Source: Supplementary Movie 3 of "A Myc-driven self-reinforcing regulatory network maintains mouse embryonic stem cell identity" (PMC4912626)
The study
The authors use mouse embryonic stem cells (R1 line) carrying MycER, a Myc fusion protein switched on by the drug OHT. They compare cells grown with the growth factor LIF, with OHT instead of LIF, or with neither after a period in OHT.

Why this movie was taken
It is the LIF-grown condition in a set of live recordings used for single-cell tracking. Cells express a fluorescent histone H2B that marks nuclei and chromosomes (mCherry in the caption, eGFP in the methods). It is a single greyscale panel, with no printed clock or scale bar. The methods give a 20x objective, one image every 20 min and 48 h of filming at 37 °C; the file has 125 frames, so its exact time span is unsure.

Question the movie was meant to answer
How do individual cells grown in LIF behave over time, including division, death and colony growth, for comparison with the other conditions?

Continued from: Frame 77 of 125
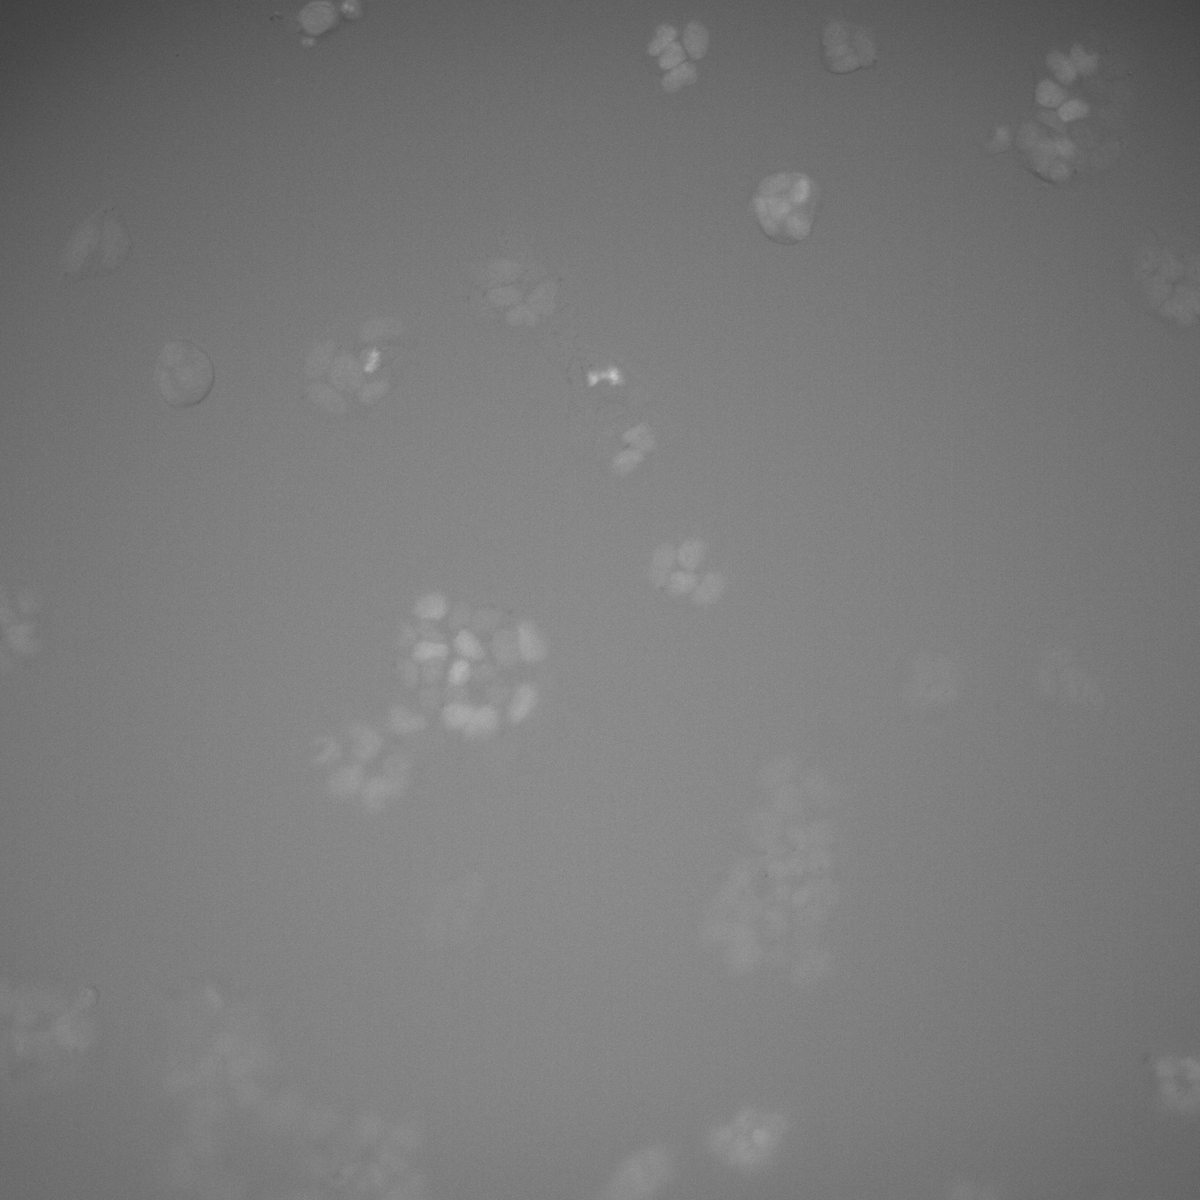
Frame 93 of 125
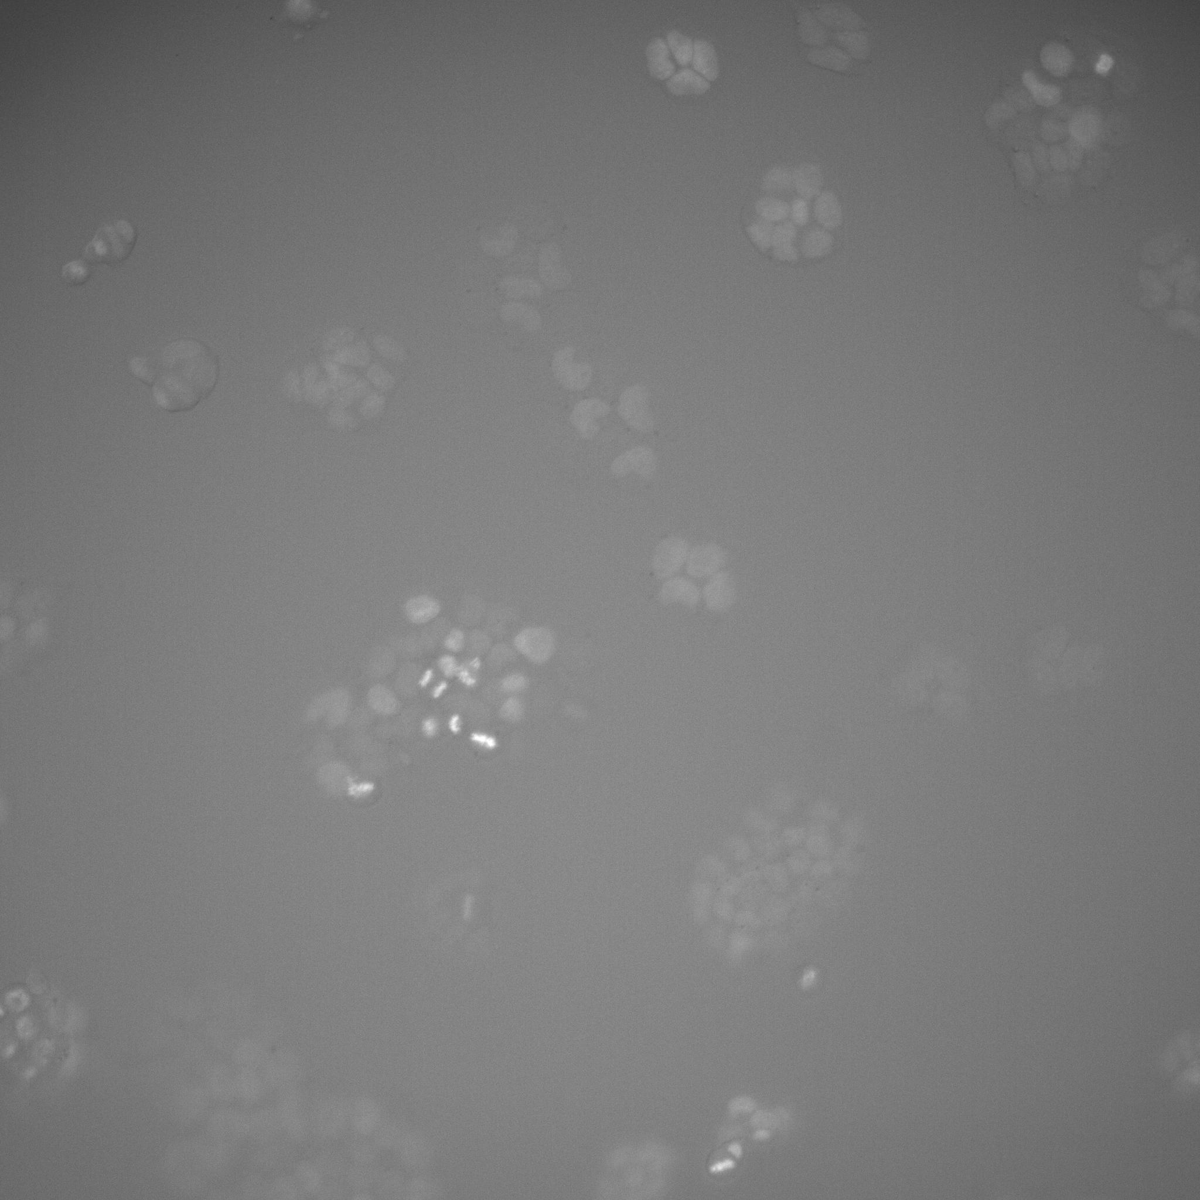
The main colony's bright lineage enters its third tracked round of mitosis, and the timing is still tightly shared. At frame 90 its eight cells were undivided, one with coarsely clumped chromatin that fits prophase. Two had separated by frame 92, and now about six are dividing or have just divided, with a metaphase plate, separating plates and decondensing daughters side by side. Born at frames 63-64, they cycled in about 10 hours, much like the previous generation. Two relatives keep large interphase nuclei, so the synchrony is starting to spread, as expected if small G1 differences add up. This colony is also merging with its lower-left neighbour, probably through growth and cadherin contacts.

The colony to the upper left had several mitoses at frames 88-90 and is back in interphase. The compact four-cell cluster, born at frames 67 and 72, and the four looser central cells, born at frames 76 and 79, remain in interphase; the loose cells have indented nuclei.

At far left, the two flat sisters born at frame 58 rounded up and both held metaphase plates at frame 90. One had separated by frame 91 and the other has just done so, after about 11-12 hours. At lower left, bright rings lie beside newly separated chromatin pairs, so they are probably prometaphase chromosomes seen end-on.

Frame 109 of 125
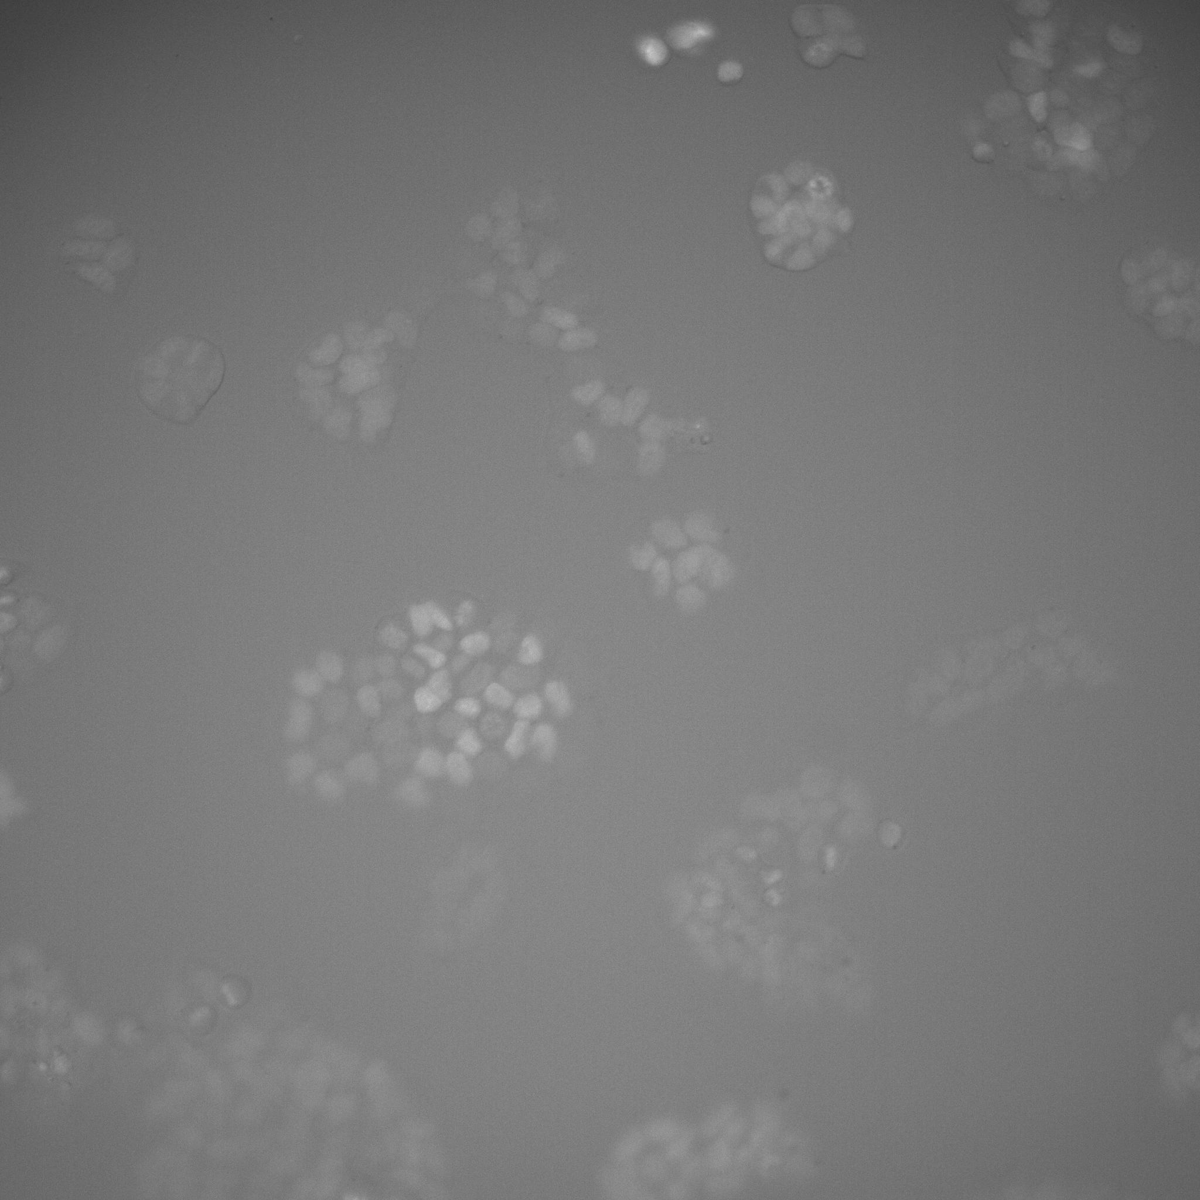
The colonies are completing another wave of division, and close relatives still divide together. In the main colony, the two bright cells that lagged at frame 93 follow: one separates at frame 95, while the other forms a metaphase plate at frame 96 and is a pair by frame 98. The lineage's separations thus spread over about two hours (frames 92-98), against one 20-minute interval in the generation before, as small G1 differences would predict. The compact four-cell cluster beside it divides between frames 96 and 101, after about 10 hours. The four loose central cells with indented nuclei divide between frames 101 and 106, after about 9 hours if tracked correctly, so their faster pace has held.

The far-left sisters' four daughters now form a small group. The lower-left ring aligned into a plate at frame 94 and separated, confirming prometaphase. The top rosette loosens and enters mitosis: chromatin plates appear in its cells at frame 105 and again near frames 107-108, and the cells round up and come apart into three bright bodies.

Two blurred colonies on the right divide at frames 99-103 and then join into one band, probably by spreading and adhesion. At lower left, a cell with several dense chromatin balls appears at frame 99 and slowly fades, which fits apoptosis. Similar fragments lie under the right-hand colony at frame 104 and beside the central cells from frame 105, so the latter probably drifted in.

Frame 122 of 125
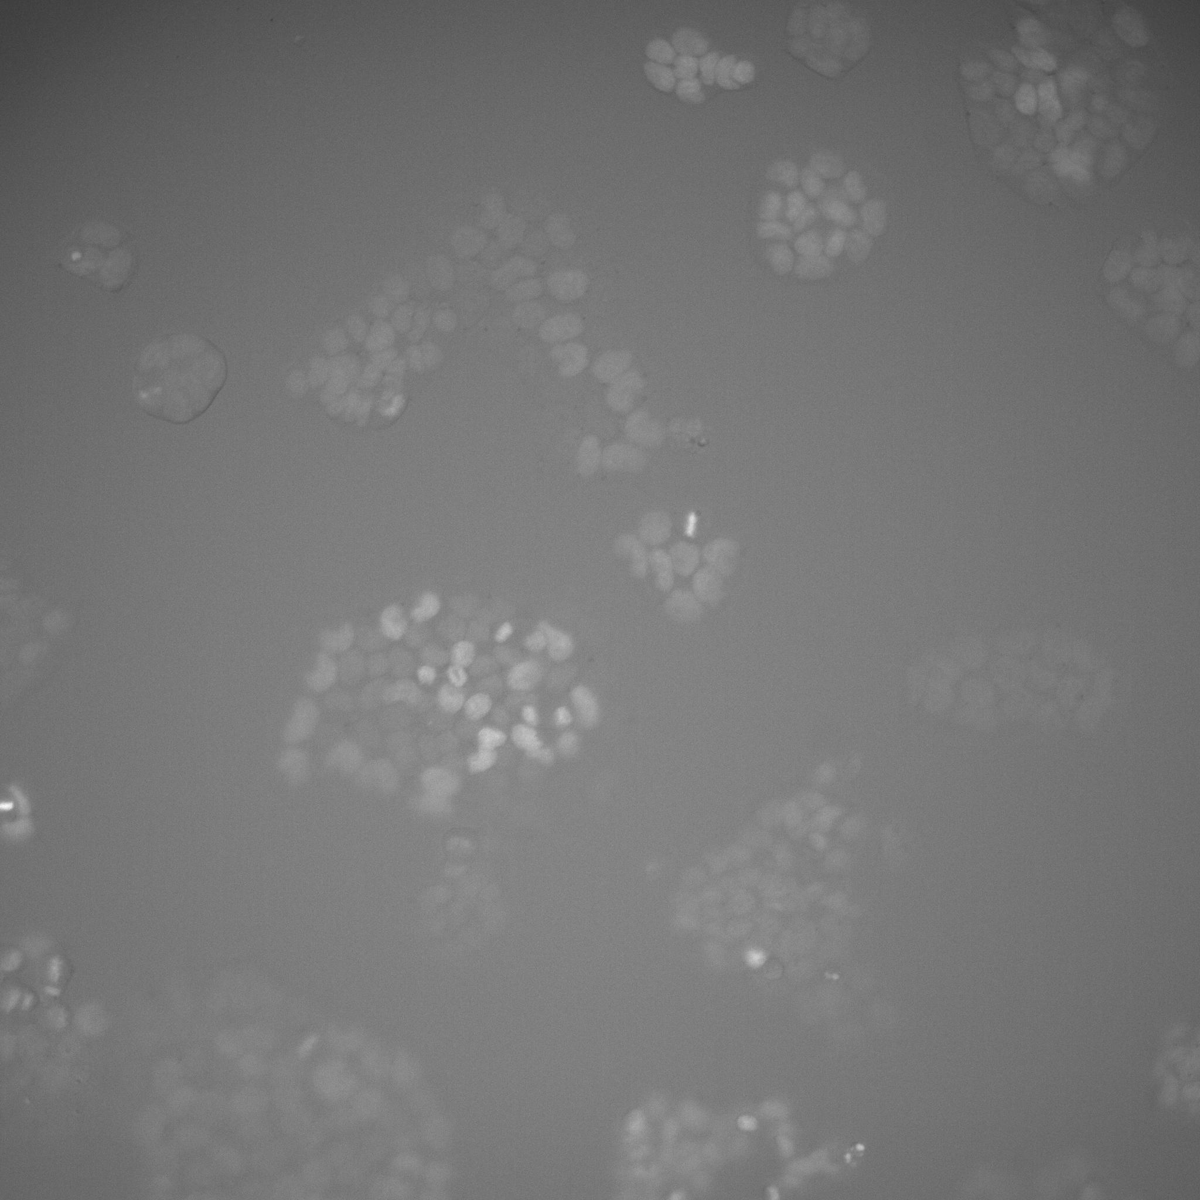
The main colony's bright lineage is starting its fourth tracked round of mitosis, about 9-10 hours after the third. All its cells look interphase at frame 118; 40 minutes later two show prometaphase chromosome rings, one a metaphase plate and one separating chromatids, and by now several compact daughter pairs are present. Many relatives remain in interphase, so the wave is incomplete. Dimmer cells in the same colony had condensed earlier, around frame 113. Phase therefore follows lineage more than shared surroundings, which supports inherited timing.

Other colonies keep their own clocks: the upper-left one divides near frames 110-114 and again near 117-121, probably different cells, and joins the loose chain beside it. The bottom colony runs through a burst of plates and separations at frames 115-121. The compact cluster, born around frames 96-101, shows its first metaphase plate.

At the top, the rounded mitotic cells draw back together: by frame 113 they form a compact rosette with more nuclei than before, about eight, so the loosening was part of division. The one cell left outside holds two nuclei by frame 118 and has joined the rosette by now.

Bright fragments at the edge of the bottom colony, and a small cell breaking up beside the lower-right colony at frames 120-122, show that some death continues. In that colony another cell's chromatin, irregularly condensed at frame 119, has given way to one dense round body, perhaps a death during mitosis.

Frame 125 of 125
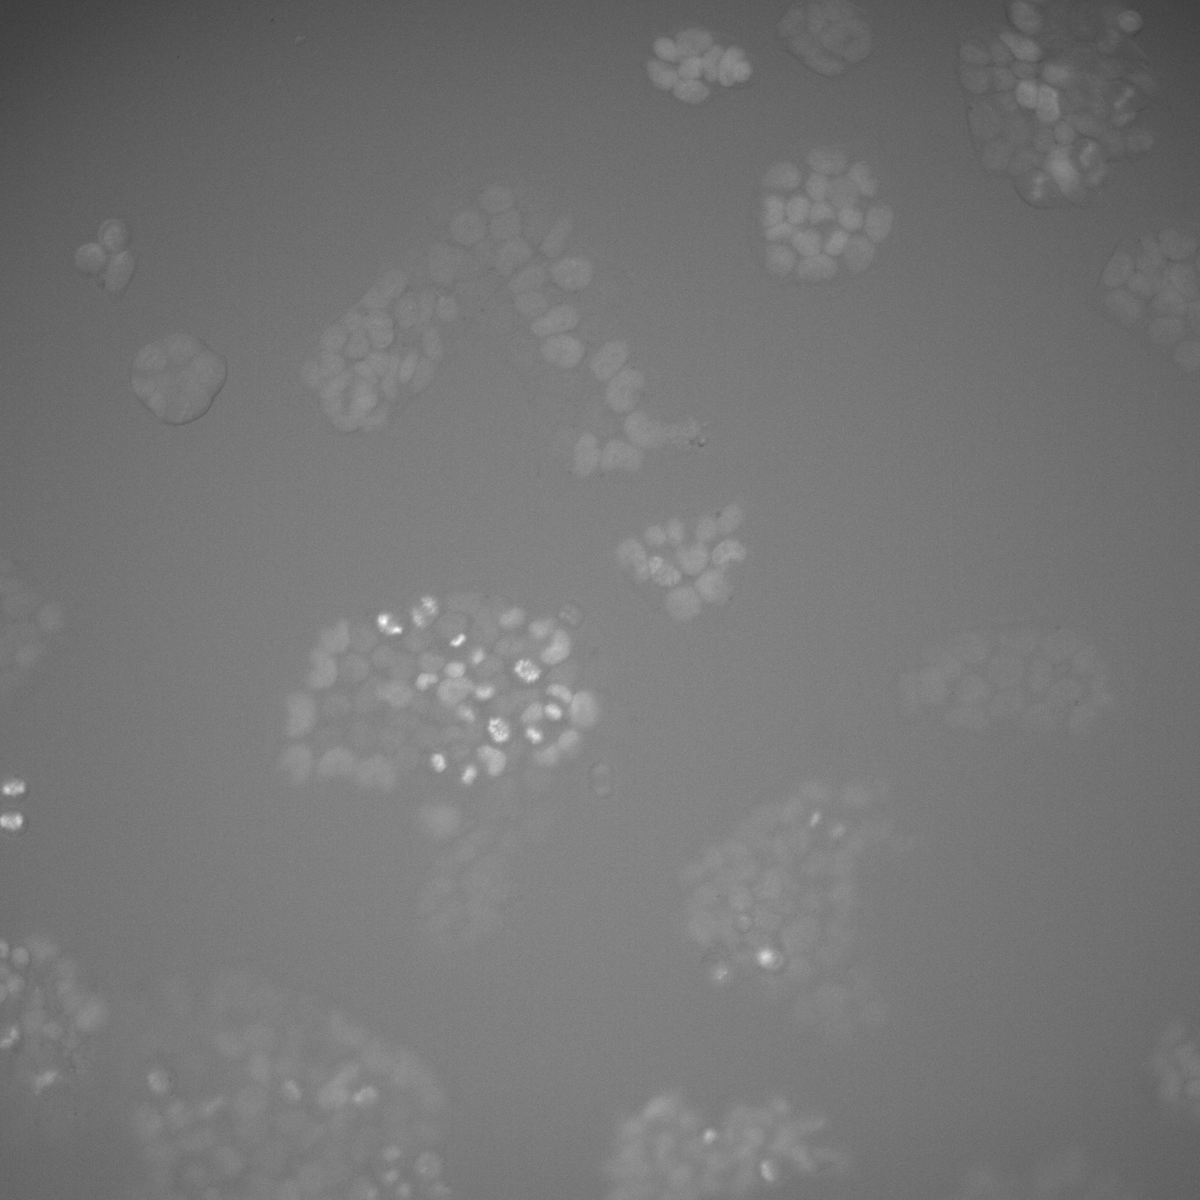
The main colony's bright lineage reaches the height of its fourth tracked mitotic wave, apparently in two bursts. The first daughters decondense by frame 123, when almost no cell is in metaphase. Twenty minutes later at least six others have condensed or aligned their chromosomes. Some have now separated compact daughters, while new cells, including two neighbours at the upper edge that are probably sisters, have just condensed. The wave has lasted over an hour and a half, so it is broadening but not dissolving, as expected if small inherited differences add up.

In the neighbouring cluster, one plate splits by frame 123 and a second by frame 124; both daughter pairs then decondense, while another nucleus coarsens, probably in prophase.

Death remains limited: one bright body in the lower-right colony persists all hour, suggesting pyknosis.

The LIF baseline is thus sustained cycling near 10 hours (about 11.5 if the file spans 48 h), with cohesive, lineage-timed growth. Comparison with OHT needs the other movies.

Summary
LIF-grown mouse ES cells repeatedly duplicate and segregate their chromatin, and most daughters stay together as colonies. LIF is known to support this self-renewal through STAT3; here H2B shows only the outcome. Sparse, mostly single cells attach and start dividing within about 5 h (frames 1-17). The bright lineage left of centre, in anaphase or telophase at frame 1, divides again at frames 32-33 (about 10 h), 63-64 (about 21 h), 92-98 (30-32 h) and from frame 120 to the end (about 40-41 h), when the wave is still incomplete. That gives cycles of about 9.5-11.5 h at 20 min per frame, or about 11-13 h if the file spans 48 h; other tracked cells take about 8-12 h. The bright relatives separate within 20 min of each other in two generations, then over about two hours. A dimmer founder shares the same colony from the start and keeps other timing. Detectable nuclei rise from about 40 to at least 240, an undercount because crowded nuclei overlap. Several colonies later merge. A few cells die by apoptosis without halting growth.

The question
Largely answered for this field. Division is clear: plates, separating chromatids and daughter pairs appear throughout, and mitosis usually passes within an hour or so (frames 44-49, 118-125). Colony growth is also clear, from single cells at frame 1 to many-celled colonies at frames 77-125. Death is limited but real: a round cell blebs and shrinks at frames 12-16 (upper right), a nucleus collapses into dense balls at frames 50-53 and fades by 76 (lower left), and a similar cell appears at frame 99. Condensed bodies also drift in, as at frame 13, so not every bright dot is a local death. Blur, crowding and moving cells prevent full lineage tracking and a death rate. By the same count, the passage 1 LIF movie grows alike (about 30 to 230), while the passage 9 OHT movie grows less (about 50 to 125) and holds more debris; these are single fields, so they suggest a difference without proving an effect of Myc. Pluripotency is not reported.

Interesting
First, relatives keep mitotic timing over several generations (frames 33, 64, 93, 125) while colony neighbours differ. In other work, sister and cousin ES cells have similar cycle lengths, and MEK inhibition weakens this [PMC9417417]; sister synchrony in LIF medium fades over successive divisions [PMC5833898], as here. Confidence is high for this lineage, low for generality. Test: track many lineages with a FUCCI reporter, with and without MEK inhibition.

Second, compaction can hide division. The round cells at the top and upper left divide at frames 19 and 26, yet by frame 49 each daughter pair looks like one smooth round cell; the top rosette later loosens for mitosis (frames 105-108) and re-forms with about eight nuclei by frame 113. Tight cadherin adhesion that relaxes in mitosis could explain this. Confidence is high for the divisions, moderate for the cause. Test: film E-cadherin and a membrane marker in three dimensions.

Third, colony form varies: some are compact with smooth rims, while the central cells form a loose chain with indented nuclei (frames 82-125) yet still divide about every 9 h, so looseness is not slow cycling. Weaker adhesion, greater motility or early exit from pluripotency are possible. Confidence is moderate for form, low for fate. Test: stain the tracked colonies for E-cadherin, Nanog and Oct4.

